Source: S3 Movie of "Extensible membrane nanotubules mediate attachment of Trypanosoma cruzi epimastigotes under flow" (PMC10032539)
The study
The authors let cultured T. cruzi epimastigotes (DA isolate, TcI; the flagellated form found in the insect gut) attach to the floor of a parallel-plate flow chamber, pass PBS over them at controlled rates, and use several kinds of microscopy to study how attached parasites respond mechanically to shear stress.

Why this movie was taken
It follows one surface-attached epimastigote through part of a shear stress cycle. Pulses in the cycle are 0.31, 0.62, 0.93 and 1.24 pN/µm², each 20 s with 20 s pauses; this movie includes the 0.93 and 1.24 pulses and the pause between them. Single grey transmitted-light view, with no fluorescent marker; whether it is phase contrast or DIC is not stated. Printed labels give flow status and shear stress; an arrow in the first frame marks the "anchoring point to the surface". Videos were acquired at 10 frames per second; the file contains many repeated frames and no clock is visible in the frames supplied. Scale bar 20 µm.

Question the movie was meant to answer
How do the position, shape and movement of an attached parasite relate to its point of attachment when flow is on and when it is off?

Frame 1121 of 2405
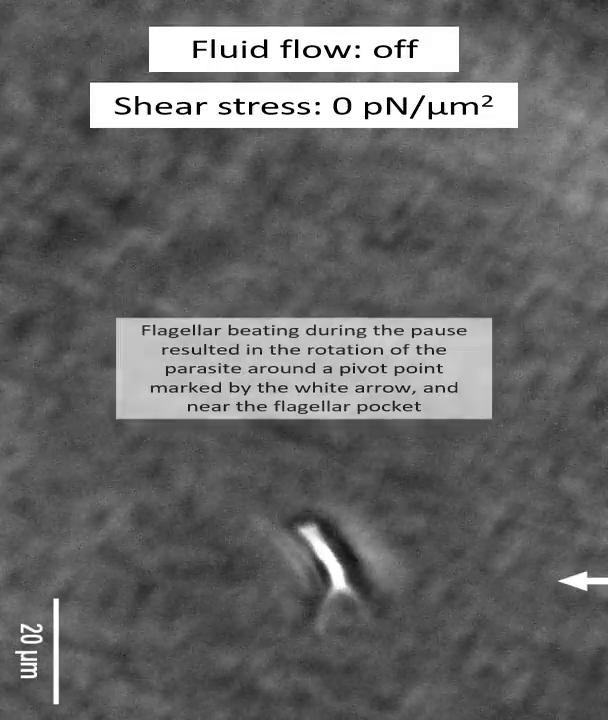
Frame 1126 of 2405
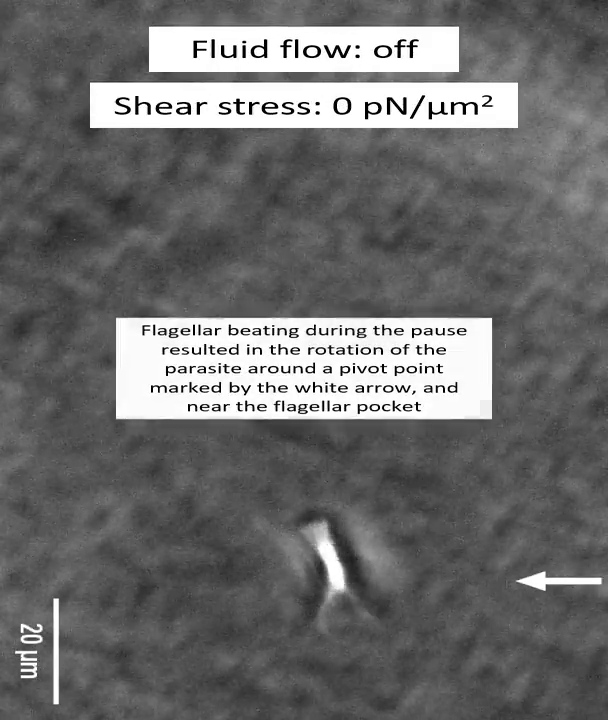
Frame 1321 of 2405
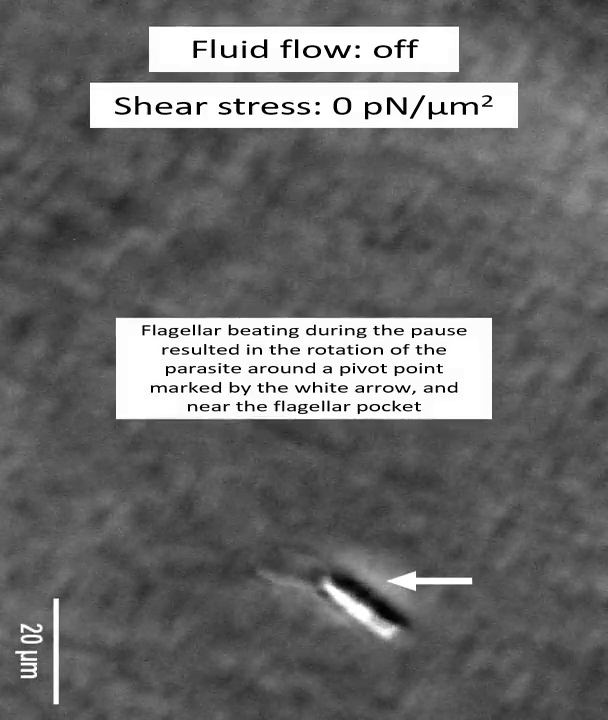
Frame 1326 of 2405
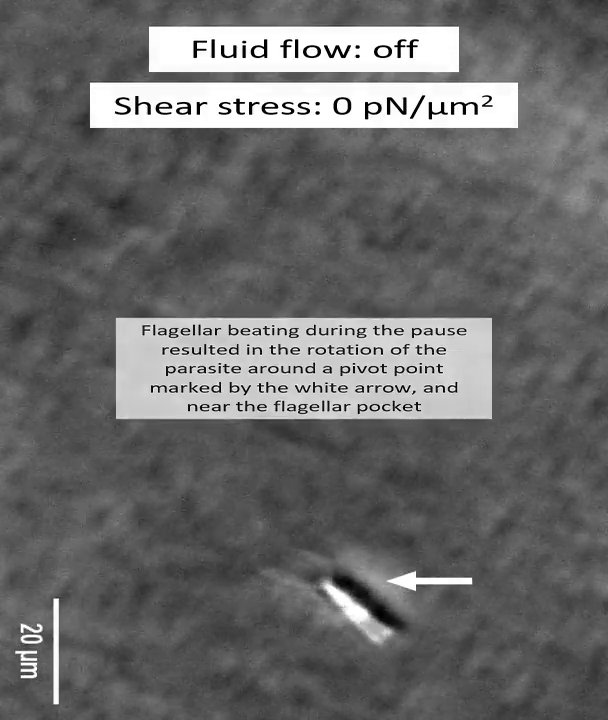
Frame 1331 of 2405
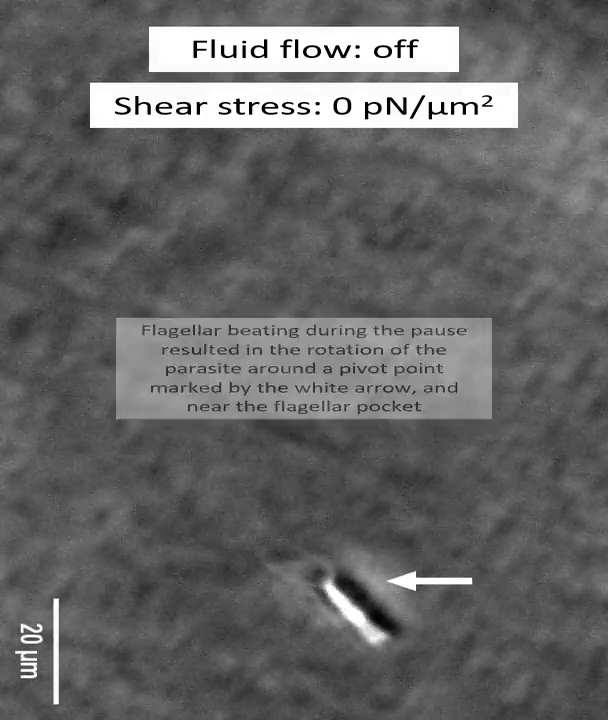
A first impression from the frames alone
The V follows almost a full one-way turn, so a wrapped or snagged tether could mimic a moved attachment. Seen: the pocket-to-posterior direction passes up, right, down and left, then up again, always clockwise in the sampled views. Beating drives the turn to about 1461, and flow onset continues it in the same sense by 1509-1578. The net turn is close to 360°, after which the cell is loaded near the flagellum-body junction. Later the V opens at constant shear and the flagellum lies upstream. Inference: a tip-attached nanotubule could be wrapped or caught around the flagellar base during this turn, move the apparent load point to the pocket, then slip free. This is an alternative to the authors' reading that the parasite end of the nanotubule moved. It would predict sudden release of the V without molecular relocation of adhesion.

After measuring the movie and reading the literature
Parasite's full turn probably did not cause V
In the one filmed event, a tethered Chagas parasite turned once around before flow folded it into a V, but it was already held near the base of its flagellum as the turn began, so a tether wound up by the turn is an unlikely cause.

This rests on one cell, one turn and one V. The nanotubule cannot be seen in the movie, so its insertion point, and therefore the mechanism, is untested. What can be tested is the order of events, and it speaks against the first reader's explanation.

The turn is real. The posterior direction goes from about +99° in the 0.93 pulse to -260° after the V opens, a net clockwise turn of about 359°. Beating drives 230° of it, with 10 small reversals among 58 steps; flow drives about 139°. The flow-driven part needs no special cause: the body was pointing against the flow and clockwise was the shorter way round.

If winding made the V, the flagellar base should become the load point only as the turn accumulates. Instead, at 1106-1121 the flagellum bends, its base arrives near the original anchor and its distal part beats freely. In the first block of the turn the base already moves by only 0.54 µm rms. Across the turn, 22 of 50 windows with 20-60° of rotation are at or below 0.6 µm, against 0 of 101 in the pauses where the tip leads. Windows overlap; only 3 of 7 independent blocks pass that limit, and the pivot drifts, lying a median 1.7 and at most 3.4 µm from the first-pause tip spot. Two checks went against me: base-versus-flagellum stillness does not discriminate, and the tip-pin control failed because the flagellum bends.

The V lasts about 5.5 s and opens in two jumps of about 8 and 9.6 µm, about 0.8 s apart, with a hooked distal flagellum in between. The body does not unwind. Sliding of the tether neck, loss of a second contact or slipping of a snag would all look like this.

Neither S1 nor S2 has a comparable turn or a V (0 of 2). S2 appears to show off-tip loading without a turn, but with two filaments.

The source paper already reports this cell's rotation, pivot and V in Fig 7 and proposes neck migration. Fig 5 and S2 Fig plot tether length only. The stepwise return and the wrapping alternative were not found there.

Conclusion: observation confirmed; winding by the turn unlikely (about 8%); a snag before the turn possible (about 17%); a true change of load point best supported (about 65%), for this one cell only. Dye imaging of the tether through such an episode, in many cells, would decide.

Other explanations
1) Tether wound around the flagellar base by the turn (first reader): about 8%. For: 1 of 1, the turn precedes the V; release is abrupt. Against: the base is already the pivot in the first block of the turn; about 139° of the turn is flow alignment by the shorter way (139° versus 221°); planar rotation need not wrap a strand. No unwinding at release (-220° to -260°, same sense), weak because a loop can slip over the tip.
2) Strand snagged by one or a few beats at about 1106-1116, before the turn: about 17%. For: early pinning and stepwise release. Against: no strand seen; it must hold about 19 s including the V. Not excluded.
3) Second adhesion or tether near the base, lost later: about 25%, included in the 65%. For: the paper shows multiple tethers (Fig 6, S4 Fig). Against: pivot within a median 1.7 µm of the original anchor; the intermediate hook resembles sliding.
4) Hydrodynamic turning on a slack tether, with no pin at the base: about 5%. For: pivot drift. Against: 0 of 101 control windows are as still.
5) Active bending alone makes the V: about 3%. Against: apex upstream for 5.5 s with both arms downstream.
6) Editing or tracking artefact: about 2%. No gross cut apart from label changes.

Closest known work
Nearest: PMC10032539 (source, opened): same cell, rotation, pivot and V, with neck migration proposed. Left as new: the net turn (about 359°), pinning from the first block of the turn, and the two-jump return to the tip, each in 1 event. PMC4928115 (passages opened): rolling neutrophils, where tether breakage gives forward microjumps and some tethers become slings; shares load-bearing tethers and jumps in flow, differs because here the cell stays attached. PMC5680276 (abstract opening only): head-tethered sperm rotate about the tether point from beat asymmetry. PMC5349612 (abstract opening only): rotation tracking of rolling cells. No paper on a tether wound around a trypanosome flagellum in 7 searches.

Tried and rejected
Difference images of per-phase medians to see the nanotubule: not resolved in any phase and partly masked by captions, so its absence says nothing. Whole-turn pivot fit: 1.6 µm rms; blocks used instead. Base-versus-13-µm comparison, used in my first draft as evidence: dropped, since controls give the same ordering. Straight-line tip-pin control in pause 1: failed because the flagellum bends. The 'turn' rows and the 1116-1156 line in a check are invalid (posterior axis constant at 10°, base about 40 µm away: the segmentation took the caption box); redone from the a check segmentation in a check. That segmentation includes some flagellum at 1256-1301. Apex tracking failed at 1696-1701 in a check, redone in a check with 1701 still blurred. First S2 axis measure picked the scale bar, redone. Reading the two flagellar limbs at 1121-1456 as a tether loop: set aside because S1 shows similar double outlines from a beating flagellum, by eye only.

